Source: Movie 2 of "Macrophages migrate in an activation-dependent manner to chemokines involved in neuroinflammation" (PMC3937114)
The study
The authors culture macrophages from human blood monocytes, leave them unstimulated (M0) or activate them to a pro-inflammatory (M1) or anti-inflammatory (M2) state, and compare their migration, adhesion, receptor expression and cytoskeleton.

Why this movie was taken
It is one of three matching movies (M0, M1, M2) of a TAXIScan migration assay towards the chemokine CXCL12. This one shows M1 cells, primed with IFN-gamma for 24 h, then with LPS added for a further 24 h. Single panel, no fluorescent marker described. Cells are loaded in one well and aligned at a start line; CXCL12 (30 ng/mL in the methods table) goes into the opposite well. Cells start under the horizontal line; the chemokine side is presumably the top (not labelled). Cells already past the line in the first frame are not counted as migrated. The dark-outlined rectangles are not named in the paper; they shift together slightly between first and last frames, so judge movement against them. Methods: 37°C, one image per 30 s for 1 h, migration path 260 µm long; no clock or scale bar, and the file's frame count does not match exactly.

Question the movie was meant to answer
Do the cells change shape or position when CXCL12 is in the opposite well, and if they move, in which direction and how far?

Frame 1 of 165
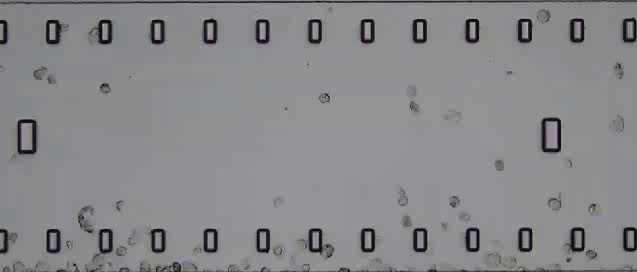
These are human blood monocyte-derived macrophages driven to the pro-inflammatory M1 state by IFN-gamma and then LPS, now placed in a shallow channel with CXCL12 in the opposite well, presumably beyond the upper edge. In leukocytes generally, CXCL12 binds CXCR4, whose Gi signalling can bias Rac-driven actin assembly toward the chemokine. The cell then extends a leading edge, grips through integrins and retracts its rear by myosin contraction. M1 activation could alter any of these steps, from receptor level to adhesion strength or cytoskeletal organisation, so the assay asks whether these cells can still turn a gradient into polarity and directed travel.

At the start, most cells crowd along the loading edge, while a scattered minority already lies in the channel, some close to the far side. Those were probably carried there during loading, and they do not count as migrated. Most cells are compact and rounded or oval, with no shared front pointing toward the chemokine. One cell below the right-hand central post has a thin line beside it that may be a protrusion, though an adjoining fragment is possible. The population therefore looks largely unpolarised, but a single frame cannot show whether the cells are motile or already sensing CXCL12.

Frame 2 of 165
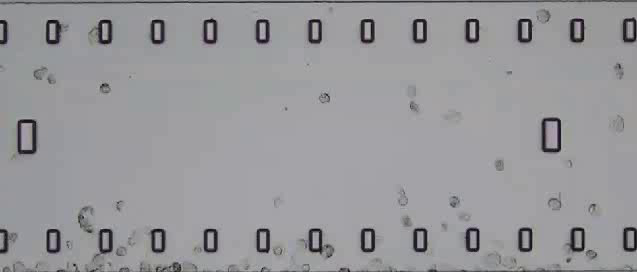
The macrophages neither moved nor changed shape over this single interval, probably about 30 s or less. Cells at the loading edge and those already in the channel keep their places relative to the posts, and the isolated round cell in the upper left part of the channel keeps its outline. The overall brightening is a change in illumination, not a cell response.

The stillness says little about CXCL12 sensing, because macrophages generally crawl at around a micrometre per minute or less, so even a migrating cell might shift too little to see here. It does show that no noticeable flow is sweeping the loose-lying cells along, which makes later displacement easier to credit to crawling. The thin line beside the cell below the right-hand central post is also unchanged, so it is still unclear whether it is a protrusion or a fragment.

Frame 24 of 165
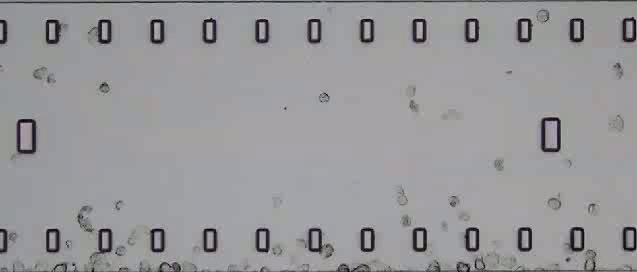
M1 macrophages are coming up out of the loading well and across the start line, while those already in the channel stay put. Over roughly 8 to 11 minutes several dark-rimmed cells appear one after another along the line, mostly with only their front part showing. One, to the left of two pale cells between two lower posts, has brought almost its whole body past the line. Near the right end, another rises until it touches a small cell already inside, so the two together look like one elongated cell.

Entry takes minutes and differs from cell to cell, so it does not look like a flow carrying all of them in. Actin-driven protrusion toward CXCL12 would fit, but so would crowding or pushing from the well, and the gradient cannot be seen.

The scattered channel cells keep their places relative to the posts and show no sustained front, including the curved, granular cell just beyond the lower posts. They may be firmly adherent, poorly responsive to CXCL12 or not viable; stillness alone cannot separate these. The thin line below the right-hand central post has neither extended nor retracted, which weakens the idea that it is an active protrusion.

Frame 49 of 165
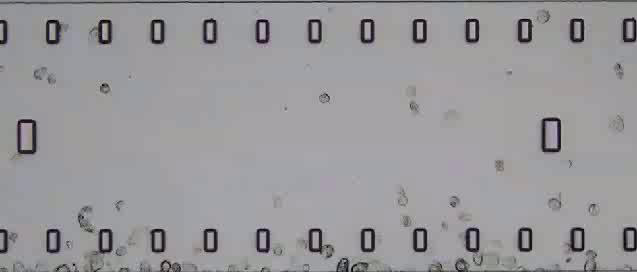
A few M1 macrophages keep working their way in at the loading edge, by only micrometres. Over another 9 to 12 minutes or so, the dark-rimmed oval cell beside the pale pair clears the start line completely and comes to rest against the foot of the nearest lower post, having gone little farther than its own length. Near the middle of the line, another dark-rimmed cell turns to stand lengthwise across it, its tip about 7 µm farther in. The pale, rounded cells between the two lower posts do not move.

These entering cells are therefore not inert. Slow protrusion with squeezing past neighbours would explain the pace, although pressure from the cells behind could add to it. All the shifts point into the channel, but cells that start at its mouth have little other free space, so this is weak evidence of steering by CXCL12.

The cells already in the channel, including the curved, granular one, hold their places and outlines. About 20 minutes in, such persistence argues against slow crawling merely hidden by short sampling. Strong adhesion, weak CXCR4 signalling, failure to polarise or poor viability could each explain it. The thin line below the right-hand central post remains unchanged, so it is probably not an active protrusion.

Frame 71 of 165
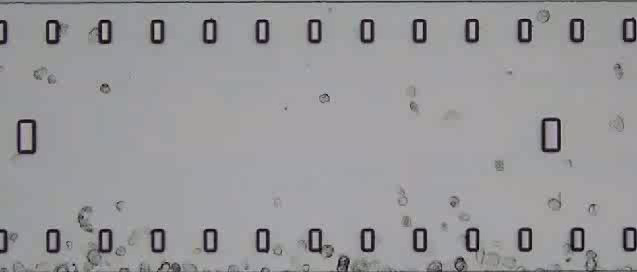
The M1 macrophages still make only short local moves at the loading edge. Over another 8 to 11 minutes, the cell below the curved, granular one, blurred at first, takes on a clear rounded outline. It draws its rear edge roughly 6 µm away from the start line while its front stays level with the foot of the post. A rear that comes forward fits active retraction rather than a push from behind, though rounding up in place would also lift it.

The oval cell that had settled against the foot of the post loses its dark rim partway through and is left as faint outlines. It may have flattened against the surface or slid partly under the post, or it may simply have left focus; the contrast is too low to decide. The pale cells beside it stay where they were. A faint patch ahead of them was already there at the start, so it is no new lamella. The cell standing across the middle of the line pushes its tip in by only another 2 µm or so.

The cells in the channel keep their positions and outlines, without a stable front or retracting rear. Limited deformation at the edge fits cells that adhere but do not keep up a migration cycle. Whether weak CXCL12 sensing, strong adhesion or altered cytoskeletal control is responsible cannot be told here.

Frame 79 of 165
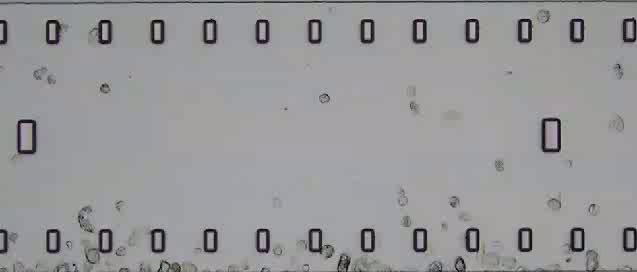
The M1 macrophages continue to change shape at the loading edge without travelling on. Over roughly 3 to 4 minutes, a dark-rimmed cell just left of the lower post beside the pale pair goes from nearly round to a narrower oval standing across the start line. The cortex can therefore probably still deform, whether through its own actomyosin or by squeezing between neighbours, but the cell gains no ground. Below the curved, granular cell, the rounded cell shows a faint veil on the side facing the channel. This may be a thin lamella spreading beside the post, although it is too pale to be sure. Near the right end, the cell that came to touch a resident one now shares a single smooth outline with it, so the two either press closely together or overlap.

The pale cells between the two lower posts still do not move. The channel cells, including the curved, granular one, remain in place. The thin line below the right-hand central post looks fainter, but at this contrast that cannot be called retraction. Longer observation, rather than this short interval, must tell whether edge deformation ever becomes travel.

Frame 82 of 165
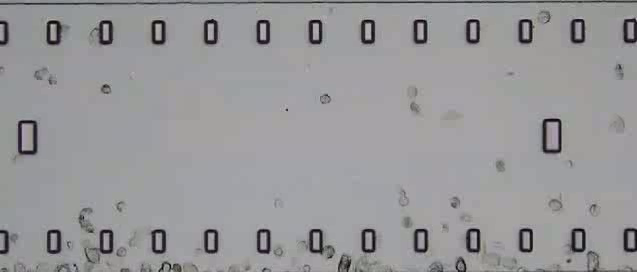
One M1 macrophage changes shape at the channel mouth over this interval of roughly 1 to 1.5 minutes; none migrates. The cell below the curved, granular one loses its round outline. Its upper edge flattens, and its corner away from the post draws out toward the channel, where the faint veil lay. Uneven extension of the front would look like this. Part of the sharper edge comes from an image refresh in the same interval, so the reading is tentative.

Cells and posts also shift together by a tiny amount in a single step, so this is movement of the whole view rather than crawling. Measured against the posts, the cells in the channel, including the curved, granular one and the isolated round cells, stay where they were. At the loading edge, the narrowed oval cell keeps its shape across the start line, and the pale pair between the two lower posts gains no ground. The interval is too short to exclude slow crawling. About halfway through the recording, it adds to a picture of cells that can deform locally without building a lasting front and rear toward CXCL12. Whether sensing, adhesion or the cytoskeleton limits them remains open.

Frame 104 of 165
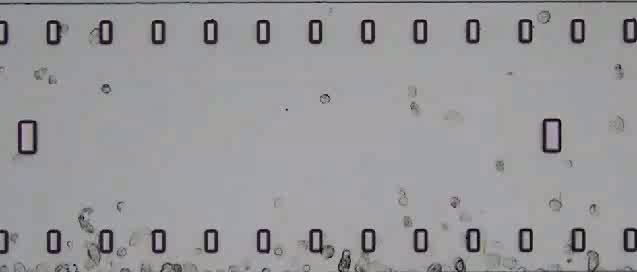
Two M1 macrophages at the loading edge push fronts toward the channel, yet neither sets off across it. Over roughly 8 to 11 minutes, the cell between the lower posts, just below the curved, granular cell, changes from a broad outline to a narrower, upright one beside the post. The dark-rimmed cell near the middle of the start line sends out a clear, rounded cap about 5 µm long at its inner end while its rear stays at the line. A cap clearer than the granular body could be a bleb driven by cortical pressure or a granule-free actin front; without a label these cannot be told apart. Since the start this cell's tip has come in about 20 µm, a little more than a cell diameter, at around half a micrometre per minute or less.

Farther right, the narrowed oval cell tilts a little and the pale pair does not move, so only a few cells are active. Both fronts face the presumed CXCL12 side, but that is also where the free space lies.

Relative to the posts, the curved cell and the other channel cells keep their places. Their sharper, thinner rims suggest a slight focus change, not new protrusions. With well over half the recording gone, unproductive polarisation looks more likely than a brief delay, but its cause remains unresolved.

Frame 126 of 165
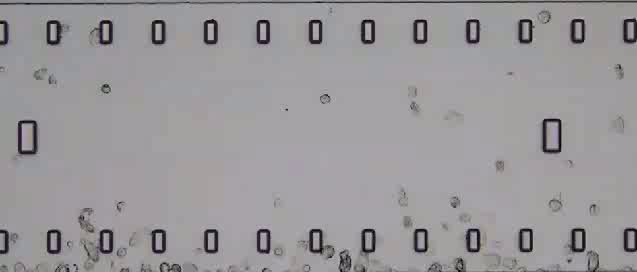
The M1 macrophages still deform in place rather than travel. Over roughly 8 to 11 minutes, the clearest activity is again in the cell between the lower posts, just below the curved, granular cell. Its upright outline leans over, and its upper end appears to reach up toward the curved cell, while its body stays beside the post. A partly anchored cell whose actomyosin cortex is still active could do this, although nearby cells may also be pressing on it. The curved cell holds its position, so this is not the start of a moving pair or stream.

Along the start line, the dark-rimmed cell near the middle and the narrowed oval cell to its right gain no clear ground, and the pale group does not advance noticeably. Cells farther into the channel remain fixed relative to the posts. More than three-quarters through, shape change still does not become net travel toward CXCL12. This fits a failure to coordinate polarity, adhesion and rear release, but cannot show which step fails.

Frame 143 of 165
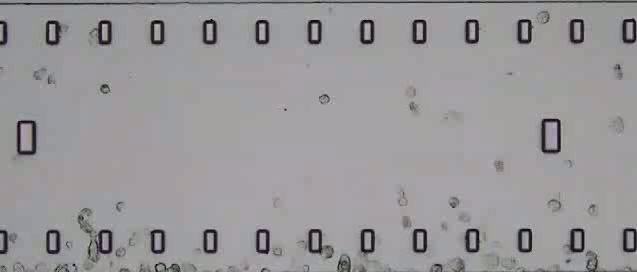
The M1 macrophages still spend their activity on deforming in place, most clearly in the cell between the lower posts below the curved, granular cell. Over roughly 6 to 9 minutes, its broad upper part narrows in steps and is drawn into a slender neck that reaches the lower end of the curved cell, while its body remains beside the post. A cell anchored at both ends, pulled thin by its own actomyosin or by tension on a shared contact, would look like this. The curved cell's lower end also smooths and seems to join the neck, so that cell may not be wholly passive, although its main body holds position.

Near the middle of the start line, the dark-rimmed cell becomes rounder and its tip draws back by about 4 to 5 µm, giving up roughly a quarter of the ground its front had gained. Its front is therefore not stabilised, as it would need to be for travel. The narrowed oval cell to its right also loses its shape, becoming broad and pale, which fits relaxation or spreading, or a neighbour moving over it. Cells farther into the channel stay fixed relative to the posts. Contractility or adhesion evidently persists locally, but nothing here turns it into travel toward CXCL12.

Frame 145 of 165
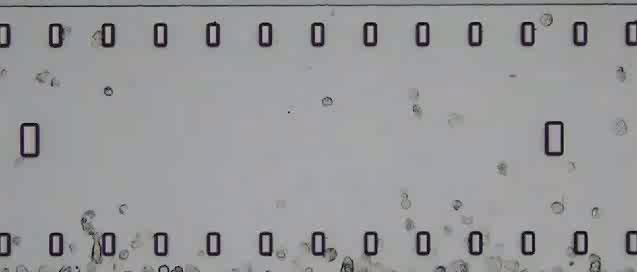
The M1 macrophages did not visibly migrate over this interval of about a minute or less. Every cell and post shifts together, by roughly a third of a cell diameter, so the view moved and the cells did not crawl. Measured against the posts, the isolated round cells and the ragged pair near the upper left keep their places, and the curved, granular cell also stays put.

The drawn-out cell below it keeps its narrow form beside the post, with its upper end still close to the curved cell. That thinning was therefore not momentary, which fits a shape held by adhesion and cortical tension, though a passive contact could hold it too. Some channel cells have slightly crisper or more complete rims, but the focus also seems to change, so this is not evidence of new protrusions. So short an interval adds little about CXCL12 sensing, but the population still shows no directed advance.

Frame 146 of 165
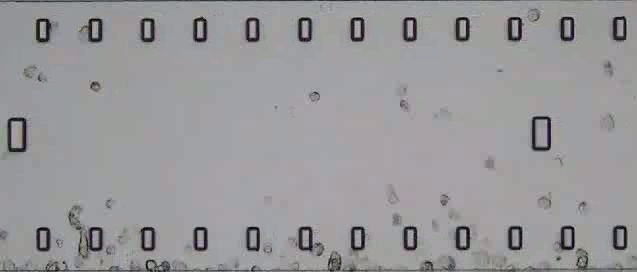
The M1 macrophages did not crawl over this interval, probably about 30 s or less. Cells and posts jump together by slightly more than a cell diameter, so the view moved again. Against the posts, the isolated round cells, the ragged pair near the upper left and the curved, granular cell all hold their positions.

The drawn-out cell below the curved one stays narrow beside its post, so whatever holds that shape, adhesion with cortical tension or a passive contact, persists. No cell drifts free after the jump. That would fit attachment to the substrate, but if only the optics moved, the cells were never challenged. Several channel cells change in rim sharpness or outline, and the thin structure below the right-hand central post looks more hooked. Focus and compression change at the same moment, so these are not evidence of new protrusions. The start-line cells show no advance toward CXCL12 either.

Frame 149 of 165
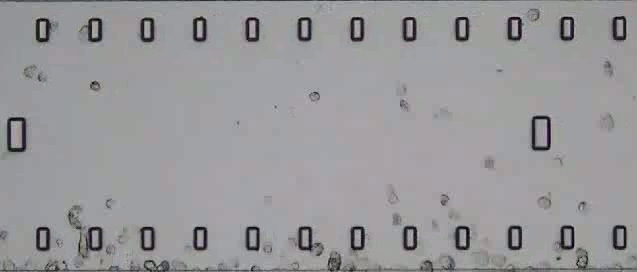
The M1 macrophages stay anchored in place over this interval of about 1 to 1.5 minutes, with no crawling or new protrusion. The ragged pair near the upper left, the isolated round cells and the curved, granular cell keep their places against the posts. The drawn-out cell below the curved one also stays narrow, and the start-line cells gain no ground.

A tiny speck, far smaller than a macrophage, appears in the open channel and then lies three to four cell diameters farther toward the presumed CXCL12 side one frame later. If it is the same particle, that is far too fast for macrophage crawling, so it is probably debris carried by fluid. Some weak local flow may therefore exist now, which qualifies the early inference of none. Cells that hold still nearby are then probably attached to, or wedged against, the surface. This would fit adhesion holding them, but it says nothing about whether they sense CXCL12.

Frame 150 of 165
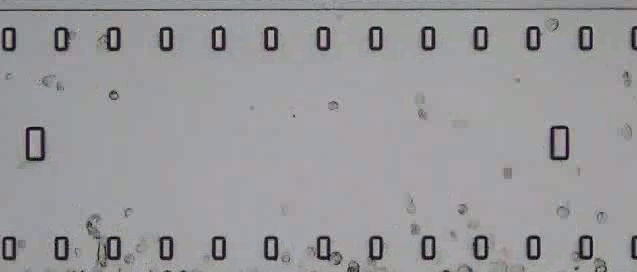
The M1 macrophages did not crawl over this single interval, probably about 30 s or less. Cells and posts jump together by roughly two cell diameters, so the view moved again. Measured against the posts, the isolated round cells, the ragged pair near the upper left and the curved, granular cell keep their places, and the drawn-out cell below it stays narrow. Much of the start line has left the view, so the cells there can no longer be judged fully.

Of the tiny specks in the open channel, one stays fixed against the posts, while another may lie two to three cell diameters closer to the presumed CXCL12 side. If it is the same particle, weak flow probably persists and the macrophages are attached firmly enough to resist it. The hooked look below the right-hand central post has faded as focus and compression changed, which supports reading it as no real protrusion.

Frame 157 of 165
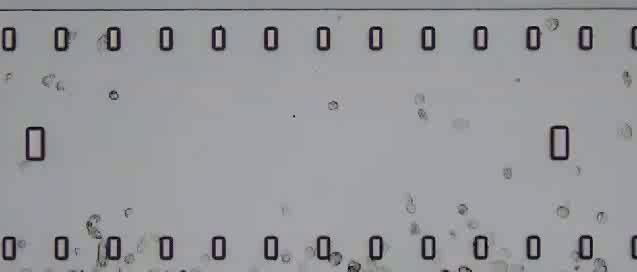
The M1 macrophages still do not crawl over roughly 2.5 to 3.5 minutes. Against the posts, the isolated round cells, the ragged pair near the upper left and the curved, granular cell stay in place. The drawn-out cell below the curved one remains narrow, but the upper end of its neck becomes less distinct by the last step, so its contact with the curved cell may be loosening. Rims and granules sharpen together at that step as the image is refreshed, so they do not show new protrusions.

The tiny speck now advances over successive frames toward the presumed CXCL12 side, by about three cell diameters or more each time, passes between the far posts and then disappears from the channel. Its speed, around 1 to 2 µm per second, is far beyond macrophage crawling. Another speck stays fixed. This strengthens the case for weak flow, with the nearby macrophages held by adhesion or wedged in place. Flow toward the chemokine well could oppose CXCL12 diffusion and distort the gradient. However, the cells had already failed to travel long before the flow became evident, so it probably does not by itself explain their immobility.

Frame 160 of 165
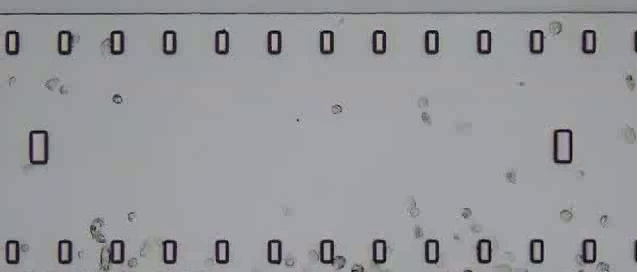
The M1 macrophages did not crawl over this interval of roughly 1 to 1.5 minutes, but the contact drawn out below the curved, granular cell appears to be coming apart. The upper end of the lower cell is blunter and stands slightly below the curved cell, where a slender neck used to reach it, while its body stays beside the post. Release of an adhesion, with tension pulling the neck back, would fit. The image is also a little softer here, so the change is tentative.

Cells and posts shift together by about half a cell diameter, so the view moved. Against the posts, the isolated round cells, the ragged pair near the upper left and the curved cell hold their positions. Paler cells look softer or fainter, but with the slight change in focus and compression this is not evidence of spreading or retraction.

The two specks visible in the open channel also keep their places, so these frames add no new evidence of flow. They do not exclude it, since both specks may be stuck to the surface. Near the end of the recording, the macrophages in view still show no directed response toward CXCL12, though much of the start line is out of view and cannot be judged.

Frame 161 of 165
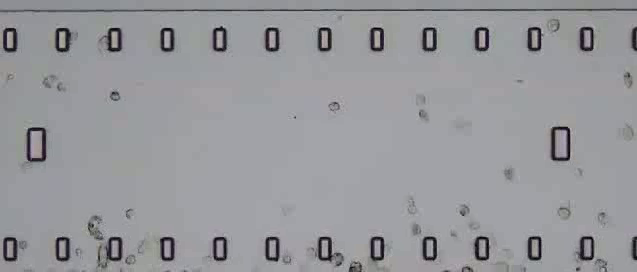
The M1 macrophages did not crawl or visibly change shape over this single interval, probably about 30 s or less. Cells and posts shift together by roughly a third of a cell diameter, so the view moved again. Measured against the posts, the isolated round cells, the ragged pair near the upper left, the curved, granular cell and its drawn-out neighbour all keep their places. The slightly firmer rims on some cells come with a refreshed image, so they are not new protrusions.

The small speck between the right-hand central post and the upper posts goes from a dot to a thin streak without moving. It is far smaller than a macrophage and probably debris, tilting or rendered differently, so it adds no evidence of flow. So brief an interval adds almost nothing about CXCL12 sensing; the cells in view simply remain attached or wedged in place, without directed travel.

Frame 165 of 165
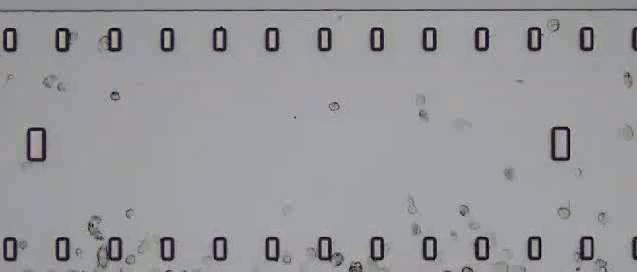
The M1 macrophages end the recording without crawling, while the cell below the curved, granular one goes on shortening. Over this last interval of roughly 1.5 to 2 minutes, with the view still, its upper end rounds off, its body bulges slightly away from the post and a clear gap separates it from the curved cell. The neck has thus been withdrawn, as expected when an anchored process lets go and cortical tension rounds the cell up. The isolated round cells, the ragged pair and the curved cell keep their places. The thin structure below the right-hand central post again looks hooked but has not lengthened, so its changes probably reflect contrast rather than protrusion.

Across the movie, a few macrophages entered at the loading edge and pushed fronts in by up to about 20 µm, a little over a cell diameter, so some probably kept a working actomyosin cortex. None was seen turning that into a lasting front and rear and travelling toward CXCL12. Reduced CXCR4 signalling, strong integrin adhesion or a cytoskeleton that cannot polarise could each explain this, and late flow may have disturbed the gradient. Comparison with M0 and M2 cells, receptor levels and adhesion is needed to separate them.

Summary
In macrophages, CXCL12 can act through CXCR4 to bias actin assembly toward one side, but travel also requires adhesion at the front and contraction and release at the rear. A few of these M1 macrophages entered the channel and pushed out fronts, without keeping that cycle going. Times are approximate, taking the movie as 60 to 80 minutes; distances take the span between the two edge lines as the 260 µm path.

By about 8 to 12 minutes (frame 24), several cells had come up across the start line. One cleared it completely and settled against the foot of a lower post by frame 49. The cell near the middle of the line pushed its tip in by about 20 µm up to frame 104, with a clear cap at the end, then drew back about 5 µm by frame 143. From frame 71 to 143, a cell between the lower posts narrowed, leaned and drew out a neck to the curved, granular cell; between frames 157 and 165 it withdrew the neck. Cells already in the channel stayed within a micrometre or two of their places. Late joint jumps of cells and posts were movement of the view.

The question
Some macrophages changed shape and a few moved, always into the channel, but none travelled in a sustained way. The largest advances were about 20 µm at the front, a little over a cell diameter and under a tenth of the 260 µm path, mostly by elongation with the rear staying at or near the start line. In the companion M2 movie, many cells elongate and go well beyond the lower posts in the same kind of chamber, so such travel would have been visible here. Weaker chemotaxis of M1-polarised macrophages is also described elsewhere (PMC11231831).

The movie answers the descriptive question fairly clearly until about frame 143, but only partly afterwards, when much of the start line leaves view. It does not show whether CXCL12 caused the entry and deformations, or why travel failed: there is no visible gradient, no chemokine-free control and no receptor signal here.

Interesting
First, the cell below the curved one drew out a neck toward it (frames 126 to 143), held it for several minutes and withdrew it by frame 165. This could be a reversible, contractile cell-cell contact, or an overlap. I am fairly sure of the shape change, unsure of the contact. Membrane and F-actin labels, with blebbistatin to block myosin, would test it.

Second, activity was confined to cells at or near the crowded loading edge, while scattered channel cells stayed almost unchanged. Neighbour contact or crowding may promote deformation, or the scattered cells may be less viable. I am fairly sure of the pattern, not the cause. Viability dye and loading at different densities would help.

Third, a speck drifted toward the presumed CXCL12 side (frames 148 to 153) at around 1 to 2 µm per second while nearby macrophages stayed put. This came just as the view was jumping, so handling of the chamber may have set the fluid moving. The cells may adhere firmly or be wedged, and flow could distort the gradient. I am fairly sure of the drift, less of what it means. Tracer beads, fluorescent dextran and integrin-blocking antibodies could separate these.

